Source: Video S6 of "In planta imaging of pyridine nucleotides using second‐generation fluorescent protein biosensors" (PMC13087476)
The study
The authors make Arabidopsis lines carrying fluorescent sensors for NADPH or the NADH/NAD+ ratio in the cytosol or plastids, and test them in several tissues with different instruments.

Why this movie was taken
It is part of the root hair imaging. A seedling expressing TKTP-mCherry-iNAP4 (lower-affinity NADPH sensor targeted to the plastid stroma, 35S promoter) was grown for 5 days in a microfluidic device and its root hair filmed by spinning disk microscopy. No treatment is mentioned. Three stacked panels: top, Ex405nm (shown green; NADPH-responsive sensor emission, 520 nm); middle, Ex561nm (shown red; mCherry reference, 610 nm); bottom, 405/561 ratio in pseudocolour, scale 0.11 (dark blue) to 0.58 (white), higher meaning more NADPH. The caption swaps the red and green names; the frame labels are followed here. Z-stacks every 2 s for 10 min; clock in min:s. Scale bar 10 µm. The sensor is not printed in the frames; its identity comes from the caption.

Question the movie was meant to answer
How do the position and the NADPH sensor ratio of individual plastids in a growing root hair behave over time?

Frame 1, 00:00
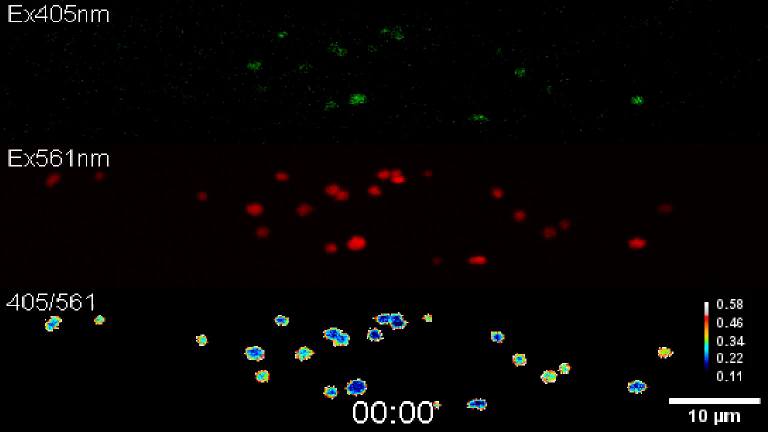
The root hair is a single tubular epidermal cell that grows at its tip. In root hairs generally, actin and myosin drive streaming that carries organelles through thin cytoplasm around a large vacuole. Its plastids are non-photosynthetic, so stromal NADPH is expected to come largely from the oxidative pentose phosphate pathway and to feed nitrogen assimilation, fatty acid synthesis and antioxidant defence. iNAP4 in the stroma reports NADPH, while the fused mCherry shows where each plastid is and how much sensor it holds. With no treatment mentioned, the movie probes how plastids travel and whether each keeps its own NADPH level.

At the start, just over twenty plastids, roughly 1–2 µm across, lie scattered along some 70 µm of hair within a band about 10 µm wide, a few touching in small clusters. The cell outline is unlabelled, so neither the tip nor any movement can be read yet. Most plastid interiors sit in the low to middle part of the ratio scale, but they differ: the mCherry-bright ones read lowest and the faint ones higher. That link to brightness, and the high-ratio rims, suggest that weak signal and background inflate the ratio, so these differences are not yet evidence of distinct NADPH pools.

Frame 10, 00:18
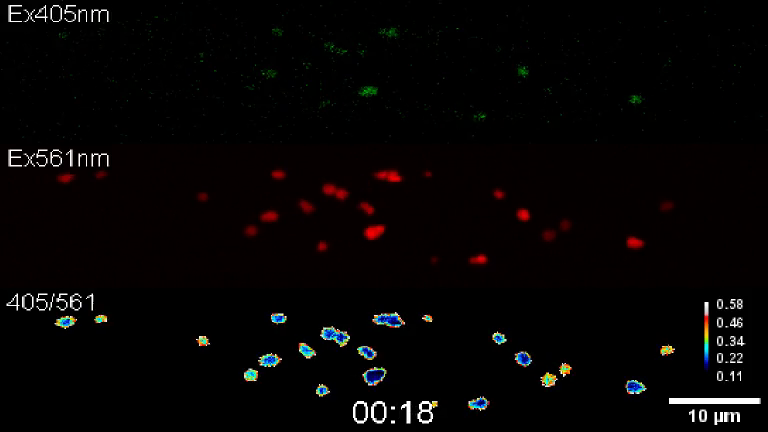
The root hair moves its plastids individually and in short bursts, rather than carrying them all along in one stream. The largest plastid barely shifts for about 12 s, then covers roughly 2 µm in 6 s, and its outline elongates along its path. A smaller neighbour drifts the opposite way, and another moves out and then turns back, while most plastids in the right half of the field stay almost still. Such stop-and-go, two-way motion fits plastids intermittently engaging actin-myosin tracks or being dragged by local cytoplasmic strands, though neither is labelled; the stretching may be pulling, or simply rotation.

The largest plastid keeps its low ratio while travelling, so relocation alone brings no obvious NADPH shift. One nearly stationary plastid brightens in mCherry within 4 s and drops from a middle to a low ratio. With brightness changing too, probably from a shift in depth, this strengthens the earlier caution rather than showing NADPH consumption.

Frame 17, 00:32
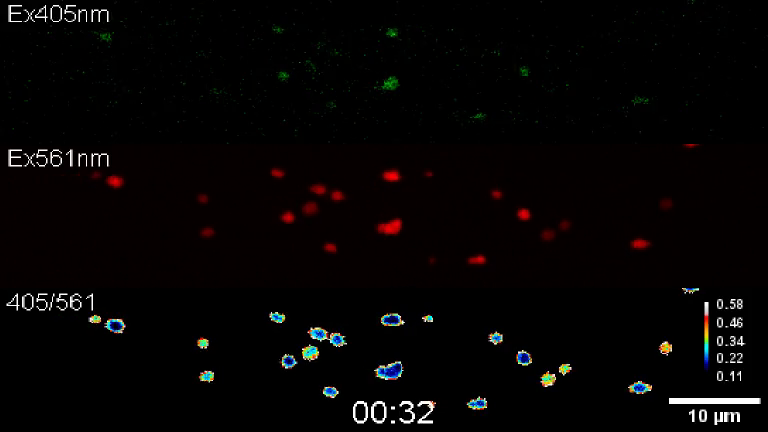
The root hair's stop-and-go transport now sends plastids both ways. One, near the left end, creeps for several seconds, then accelerates to nearly 1 µm/s, passes a slow neighbour and covers about 5 µm. Another, resting until about 00:24, leaves in the opposite direction at a similar speed. Opposite runs starting within seconds, while plastids in the right half barely move, argue against a single bulk flow and fit local engagement with separate actin-myosin tracks or strands, still an inference.

A smaller plastid reaches the largest one by 00:24, overlaps it and emerges as a bulge on its other side. They are probably sliding past or over each other rather than fusing, and a touching pair nearby separates.

The left-hand runner brightens in mCherry and drops to a low ratio, but the opposite runner keeps a middle ratio. Fast travel therefore has no consistent NADPH signature, and a third plastid that dims shows a higher ratio, again pointing to signal strength.

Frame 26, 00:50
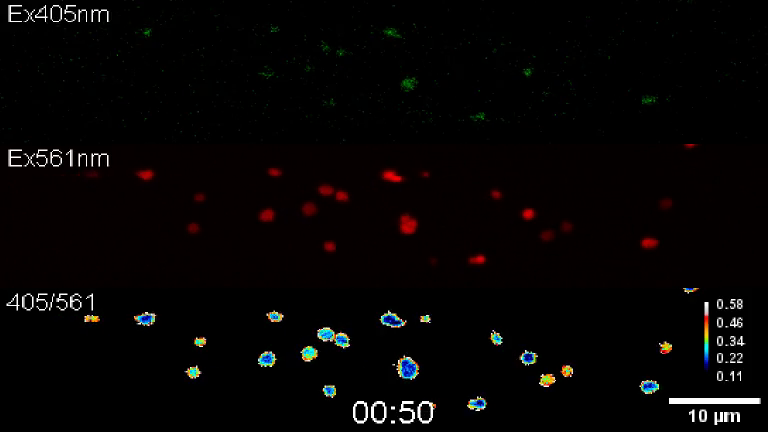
The root hair's burst of transport subsides: both runners arrive and park. The left-hand one covers about 2 µm in the first 4 s, then slows and is stationary by about 00:44, while the one going the opposite way moves roughly 1.5 µm and is at rest from 00:36. Stopping on separate schedules suggests local release from, or stalling on, actin-myosin tracks, still inferred. A third plastid stretches along its path as it moves about 2 µm, then rounds up as it slows, which fits pulling or drag better than a permanent shape change.

The largest plastid advances about 2 µm while its smaller companion separates into a distinct body by 00:44, then overlaps it again by 00:50. That supports two independent plastids, not fusion, although membrane contact cannot be resolved.

Both of these keep low ratios throughout. The third plastid's ratio rises slightly, but as its mCherry dims, so an NADPH gain is not established.

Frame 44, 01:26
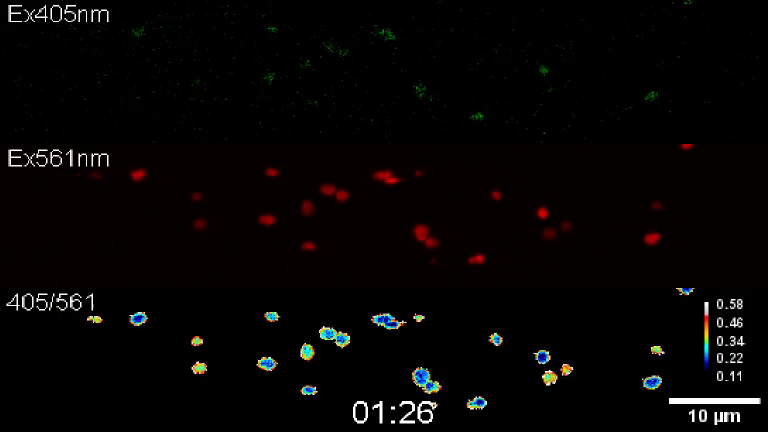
The root hair's plastids stay mostly parked while one pair makes repeated contact. The smaller companion pulls away from the largest plastid until their centres are about 4 µm apart at 01:02, overlaps it again by 01:08, leaves on a different side by 01:14 and is back alongside at 01:26. These separations confirm two independent bodies. The largest plastid shifts far less, so the companion is probably moved by its own strand or track, though a loose tether, or an unlabelled stromule, could also bring it back. The long plastid near the upper edge resolves into two overlapping bodies, probably neighbours sliding apart; a constricted, dividing plastid is possible.

Elsewhere, one plastid creeps about 1.5 µm, and another rests until 01:20, then jumps about 2 µm within 6 s.

The largest plastid's ratio rises slightly from 01:08 to 01:20 as its mCherry dims, then falls as mCherry recovers; the companion's also rises as it dims. This tracks signal strength, not contact-dependent NADPH exchange.

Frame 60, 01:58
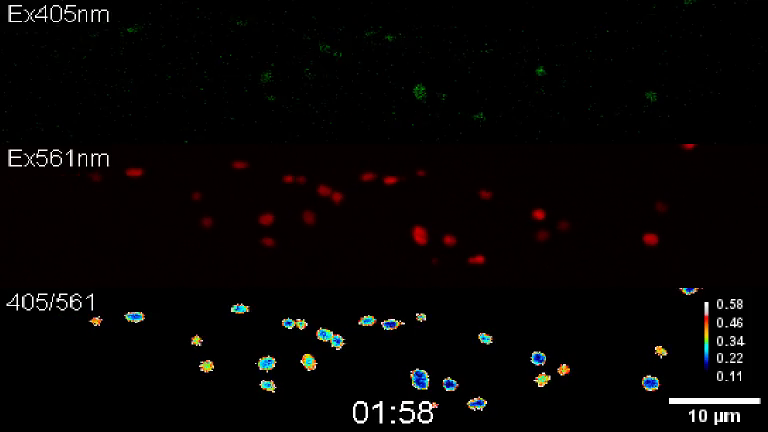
The root hair begins another round of stop-and-go transport, and its upper cluster breaks up when one of three overlapping plastids runs off. The three line up by 01:52; one pulls clear at 01:54 and accelerates to 1.3–1.8 µm/s, within reach of actin-myosin transport, lying about 8 µm from the remaining two by 01:58. Those two, about 2.5 µm apart, are neighbours that slid apart rather than a dividing plastid. The runner looks double at 01:58 because it moves while the z-stack is taken, just as the largest plastid's companion looks double at 01:52 but single at 01:58.

Two other plastids travel the same way on different schedules. One sets off at once, covers about 4 µm and parks by about 01:44; the other rests until 01:36, then creeps about 3.5 µm. The companion leaves, returns by 01:48 and leaves again, while the largest plastid stays put, keeping a low ratio. A nearly stationary plastid's ratio rises as its mCherry dims, so a real NADPH change remains unproven.

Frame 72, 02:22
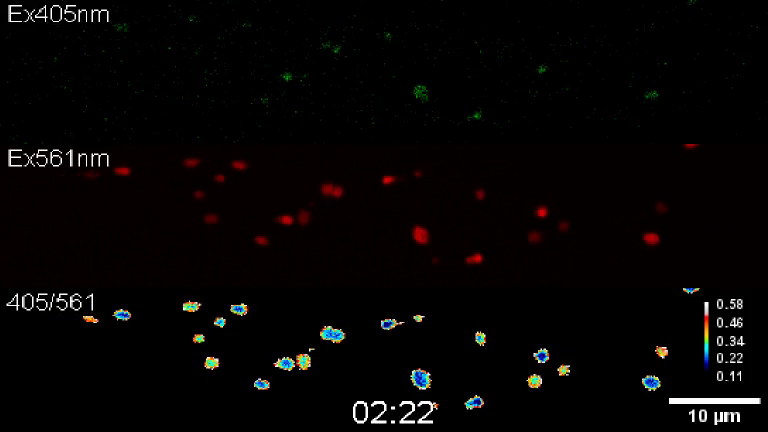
The root hair now sends three plastids the same way along much the same upper path, which fits a shared actin-myosin track or cytoplasmic strand, still inferred. First, the plastid that left the upper cluster appears as one sharp body about 4 µm further on by 02:00–02:02. It overlaps a resting neighbour at 02:06, passes it and parks near 02:14. That neighbour then sets off, covering about 5 µm; contact may have released it, or both met the same local flow.

A third plastid creeps about 2 µm until 02:10, then runs roughly 12 µm in 12 s, peaking near 2 µm/s and arriving where the displaced neighbour had rested. It crosses the touching pair at 02:12 without moving it, and a nearby plastid shifts 2 µm the opposite way, so transport remains local. The largest plastid's companion, separate and bright at 02:14, is a faint remnant in the same place at 02:16 and gone by 02:18, about 4 µm from the largest. It therefore most likely left the imaged depth, and did not merge.

The long-distance runner's ratio falls modestly mid-run and partly recovers. Movement between the two exposures could cause such a dip, so no NADPH change is established.

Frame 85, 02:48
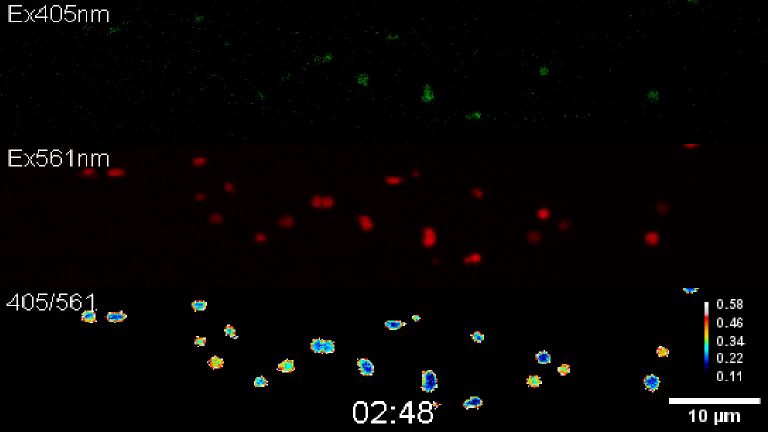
The root hair now shows slow, steady carriage alongside its faster bursts. A bright plastid slides past a dim neighbour by 02:30 and travels almost 9 µm at a fairly steady 0.3–0.4 µm/s, while the neighbour backs up about 2 µm. Close neighbours moving opposite ways again suggests separate tracks or strands rather than shared flow.

In the upper group, one plastid creeps, then covers about 5 µm from 02:36 to 02:40 and overlaps a parked plastid. A second follows about 4 µm and stops near the vacated site, a repeat that supports a common route. The touching pair swings and shifts together without parting, so the two are adherent or, possibly, one constricted plastid.

The slow traveller keeps a low ratio. At the far left, a faint, high-ratio body becomes brighter and lower in ratio after the runner arrives, probably because the runner overlaps or replaces it, not because its NADPH fell.

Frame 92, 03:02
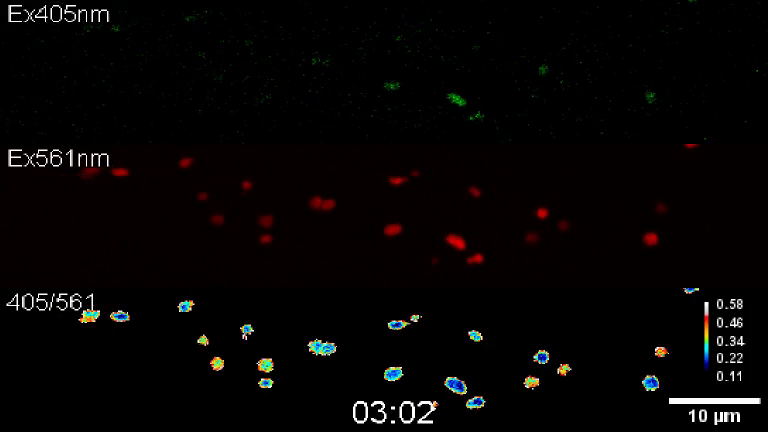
The root hair carries its two brightest plastids, the slow traveller and the largest one, along together. Each advances about 3 µm in the same direction and stops by about 02:56–02:58, and their spacing, roughly 7 µm, is hardly changed. This is the clearest sign so far of a shared strand or local flow, though separate motors working at similar speeds remain possible. The largest plastid swings from crosswise to oblique as it moves, so at least part of its changing outline is rotation, not stretching.

The flow would have to be local: the dim neighbour backs up another 2 µm, mostly after 02:58, while the right half of the cell stays still. The touching pair only rocks in place.

The largest plastid keeps a low ratio. The slow traveller's rises slightly as its mCherry dims, and the far-left body's rises again as it fades, so neither establishes an NADPH gain.

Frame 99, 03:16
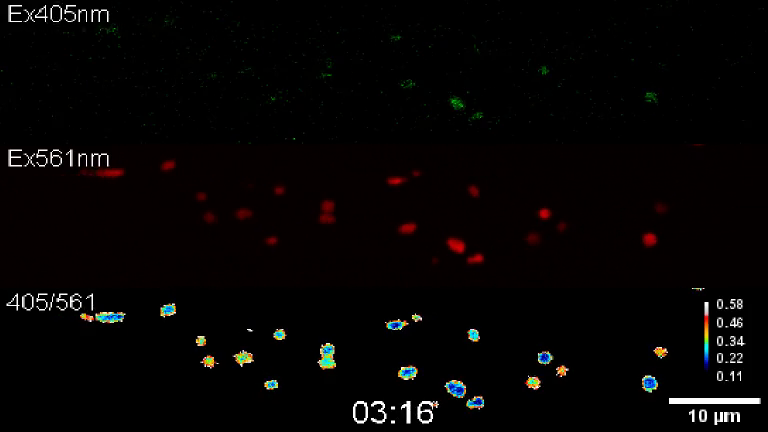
The root hair now turns the touching pair of plastids as a unit. Lying along the cell axis until about 03:06, the pair swings through roughly a quarter turn by 03:16, while its centre moves only about 1 µm. The two stay joined throughout, which strengthens the case for adhesion or a constricted, dividing plastid; the narrow waist neither deepens nor resolves which. Unequal pull or drag on the two ends probably supplies the torque.

Around it, traffic stays local and two-way. One neighbour covers about 3.5 µm, fastest near 03:06–03:08, and parks by about 03:12, while another creeps about 2.5 µm the opposite way. The slow traveller resumes, moving nearly 2 µm closer to the stationary largest plastid, so any link or flow they shared earlier was temporary.

The pair's inner member, after the turn, reads slightly higher as its mCherry dims, while the slow traveller and largest plastid stay low. Neither turning nor travel shows a clear NADPH change.

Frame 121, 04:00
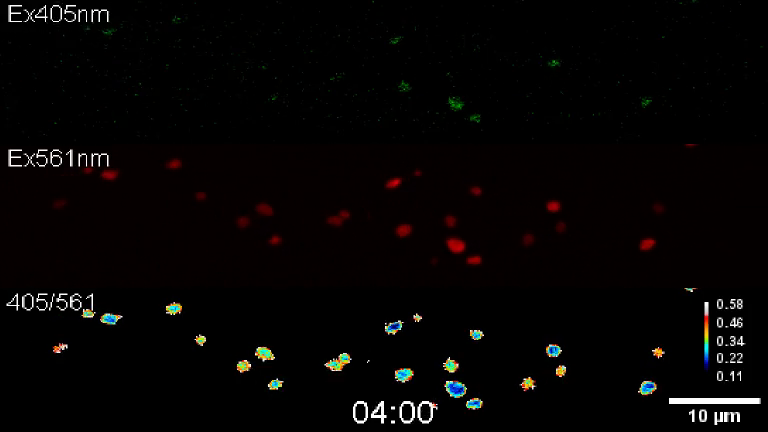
The root hair breaks up the touching pair of plastids: by 03:30 they have parted, and one travels about 13 µm, at a fairly steady 0.4–0.5 µm/s, to reach the nearly stationary largest plastid by 04:00. A smaller plastid arrives as the pair parts and settles beside the member left behind, apparently exchanging partners. No waist narrowed beforehand, so the earlier division idea now looks unlikely; reversible adhesion, or sharing a strand, fits better.

Another neighbour backs up 2–3 µm, then reverses and covers nearly 5 µm from 03:38 to 03:46, probably by changing track or motor engagement. At the far left, the long body resolves into overlapping plastids, one of which leaves.

At 03:52 several plastids blur along the cell axis while others stay sharp, suggesting a brief, shared local movement. Their high ratios there are motion artefacts that reverse by 04:00. The traveller's ratio rises as its mCherry dims, so no NADPH gain is established; the largest stays low.

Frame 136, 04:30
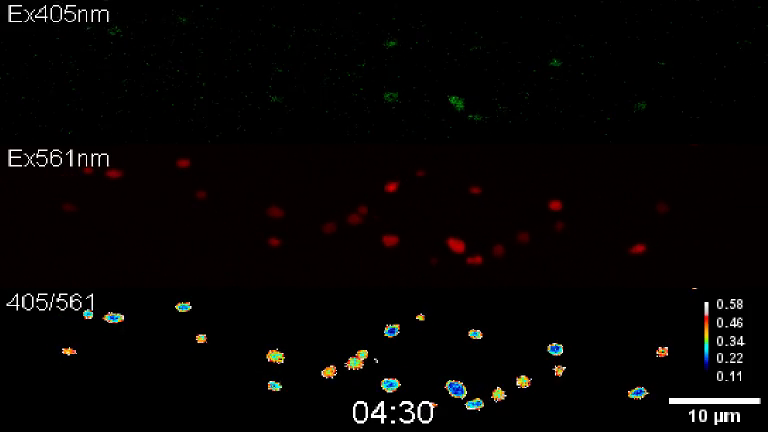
The root hair keeps passing plastids forward in relays, and contact does not hold them. The traveller that had reached the largest plastid skirts it between about 04:04 and 04:16, at roughly 0.4 µm/s. It then slows and settles 6 µm beyond its 04:00 position, while the largest plastid stays put, so they met in passing rather than docking.

Further left, a dim plastid creeps up to a neighbour, touches it near 04:16, then breaks away at nearly 1 µm/s and slows behind the joined pair, covering over 9 µm in all. The pair itself advances about 2 µm after 04:10, still together, which suggests a shared strand or local flow. The earlier slow traveller meanwhile backs up about 2 µm, so opposing actin-myosin tracks or strands probably coexist here.

The traveller's ratio dips slightly, then rises as its mCherry dims; the faint runner also ends high. The bright, stationary largest plastid stays low, so no transport-linked NADPH change is established.

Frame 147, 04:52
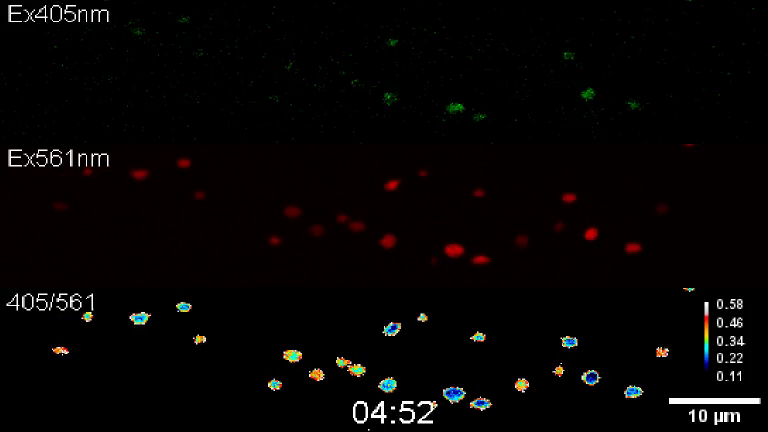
The root hair relaunches a plastid that had slowed beyond the largest one, probably the same traveller. It creeps until 04:34, slips past a parked neighbour by 04:38, peaks near 0.7 µm/s between 04:38 and 04:44, and is still moving at 04:52, about 10 µm further on. The neighbour does not follow, so actin-myosin engagement or local flow again appears to act on individual plastids.

Further left, the joined pair pivots through slightly more than a quarter turn, half of it after 04:48, and its members begin to separate. Unequal pull could both turn and loosen such a pair. Nearby, the faint runner backs up nearly 2 µm by 04:38 and stalls, while another plastid advances about 2 µm toward it, again pointing to opposing tracks or strands.

The traveller drops from a middle-to-high ratio to a very low one as both sensor and mCherry signals brighten. That fits a depth change better than NADPH consumption. The largest plastid rotates slightly, staying low.

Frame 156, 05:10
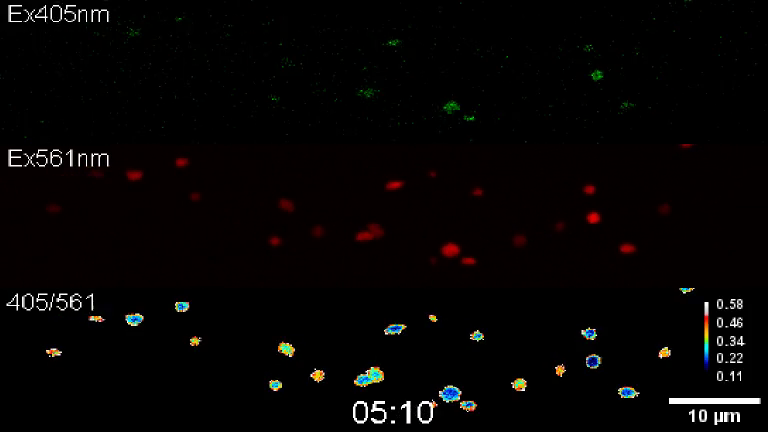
The root hair ends the traveller's long run: the plastid, probably the same one, moves about 1 µm further by 04:56 and pauses until about 05:00. It then backs up roughly 1 µm while shifting about 1.5 µm across the hair. A neighbour creeps steadily forward about 2.5 µm, closing on it. Once the traveller reverses, the two move oppositely along the hair, so they are unlikely to share one flow. Release from, or a change of, actin-myosin track is a likely cause, though unlabelled.

Further left, two small, close plastids advance about 2 µm as a larger one backs up about 2.5 µm to meet them. Overlap begins near 05:00, and by 05:10 only two lobes are distinct. Given earlier passing contacts, one body is probably hidden rather than fused.

The traveller's very low ratio persists with strong mCherry after its run ends. This suggests that the low value is closer to its true NADPH state, and that the earlier, dim reading was inflated.

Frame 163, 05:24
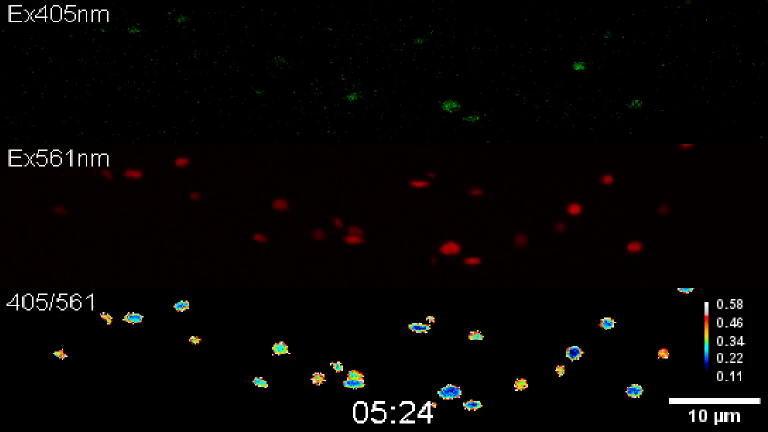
The root hair releases the plastid hidden in its left-hand cluster. The brighter member swings beneath its partner by 05:20, a third body emerges by 05:22, and by 05:24 it lies about 2 µm away. This supports overlap rather than fusion at 05:00–05:10, although the emerging body could also be a small neighbour rising into view.

Further along, the former traveller keeps backing up slowly, about 2 µm in 14 s, while the neighbour that was closing on it goes about 2 µm forward, slowing toward 05:24. They have passed without joining, which again favours separate actin-myosin tracks or strands, still inferred. On the upper route, a plastid rests until 05:14, covers about 1.5 µm between 05:16 and 05:20, then slows beside a dim neighbour, turning parallel to the hair as if aligned by pull or drag.

The former traveller stays low in ratio during its reversal, and the upper plastid while it moves. Neither change of direction nor travel brings a clear NADPH shift.

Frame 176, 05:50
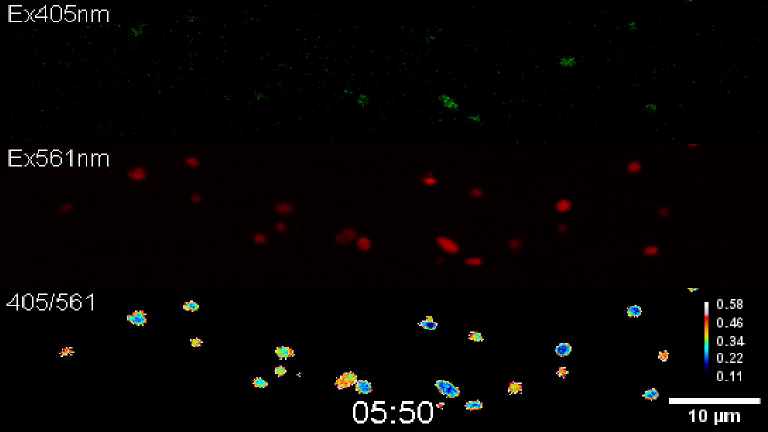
The root hair carries the newly exposed small plastid away from its left-hand cluster, confirming it as an independent body. It backs up over 6 µm: fastest before 05:28, pausing near 05:32–05:36, then creeping to another parked plastid by 05:50. A dim plastid crosses its path in the opposite direction and advances about 2.5 µm into the cluster, another case of neighbours probably using separate actin-myosin tracks or strands.

The largest plastid stays put but turns from lying along the hair to lying obliquely, looking rounder around 05:36 before lengthening again. This suggests it tips through depth as it turns, perhaps under uneven drag, though a shape change could contribute. The former traveller stops backing up by about 05:36. Near the right end, two plastids some 8 µm apart each jump about 2 µm forward a few seconds apart after 05:42, so a shared local flow is possible.

The cluster's dim members read high beside a bright, low-ratio partner; the largest plastid and former traveller stay low. No transport-linked NADPH change is established.

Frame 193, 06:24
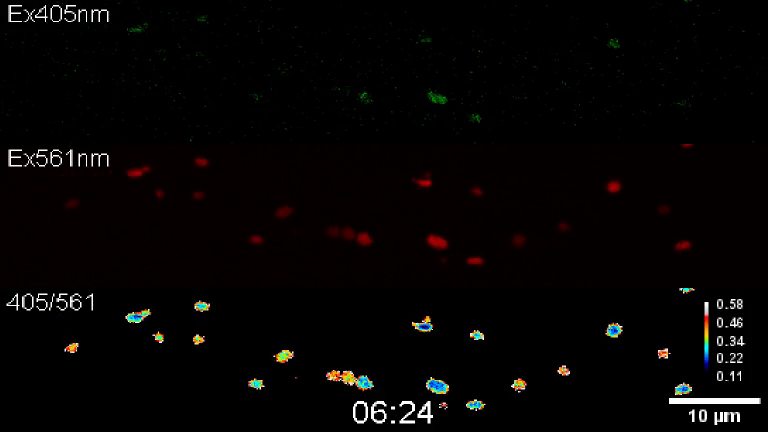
The root hair sends the small plastid released from the left-hand cluster on a long backward run, more than 13 µm in all. It creeps past the parked plastid it had reached, covering about 4 µm by 06:12, then accelerates to about 1 µm/s and reaches the far-left group by 06:24. Such abrupt acceleration fits new actin-myosin engagement or entry into a faster strand, both unlabelled.

Toward the right end, traffic runs the other way. The upper plastid that had just jumped keeps going: it covers about 5 µm by 06:00, peaking near 1 µm/s, and stops half outside the field at its upper edge, just as another plastid there slips out of view. The bright former traveller backs up about 2 µm until about 06:00, reverses, and advances about 8 µm. Its fastest stretch, 06:12–06:18, coincides with a nearly 2 µm step by the plastid near the lower edge. Shared local flow is possible, but dim plastids between them stay still, favouring separate strands or tracks.

The largest plastid backs up nearly 2 µm after 06:00. The cluster's dim part resolves into two bodies, again indicating overlap.

The former traveller stays low through its reversal, and the small runner remains middle-to-high while dim, so no transport-linked NADPH shift is established.

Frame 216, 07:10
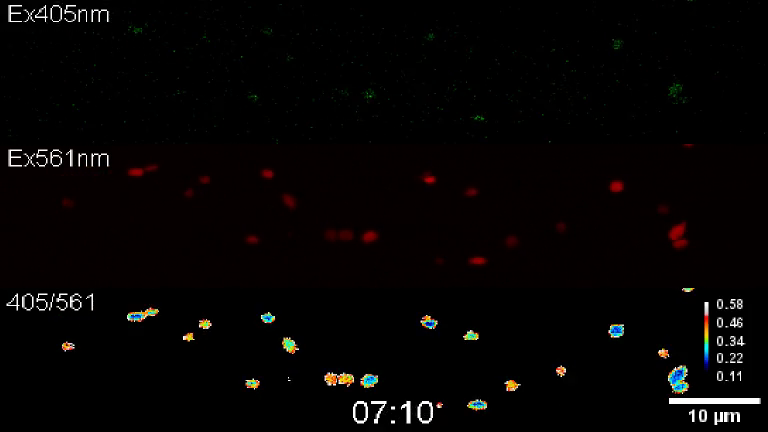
The root hair launches its largest plastid, which had crept or parked through most of the movie, on the fastest run so far. It first slips about 1 µm sideways while turning, then lies along the hair by 06:54. It speeds up through successive z-stacks, from under 1 µm/s at first to about 2.3 µm/s by 07:02 and nearly 3 µm/s at 07:04–07:06, then brakes within 4 s against a parked plastid near the right end, about 26 µm from its parking place. Even a large plastid can thus be mobilised, probably once it engages an actin-myosin track or enters a fast strand. Plastids along its route hardly move, which argues against broad bulk flow. Its elongated outline mid-run may be stretching or motion during the z-stack. A faint small body beside it stays behind, so if this is the old companion, no lasting tether joined them.

At the left, two plastids advance about 5 and 7 µm, more slowly; the smaller is probably the recent backward runner, now reversed.

The largest plastid's ratio dips by about a quarter only while it moves fast. Its 405 nm signal is then displaced behind its mCherry by up to about 1 µm, so the two exposures miss each other and the dip is not NADPH consumption. Parked before and after, it reads nearly the same low ratio, so the run left no lasting change.

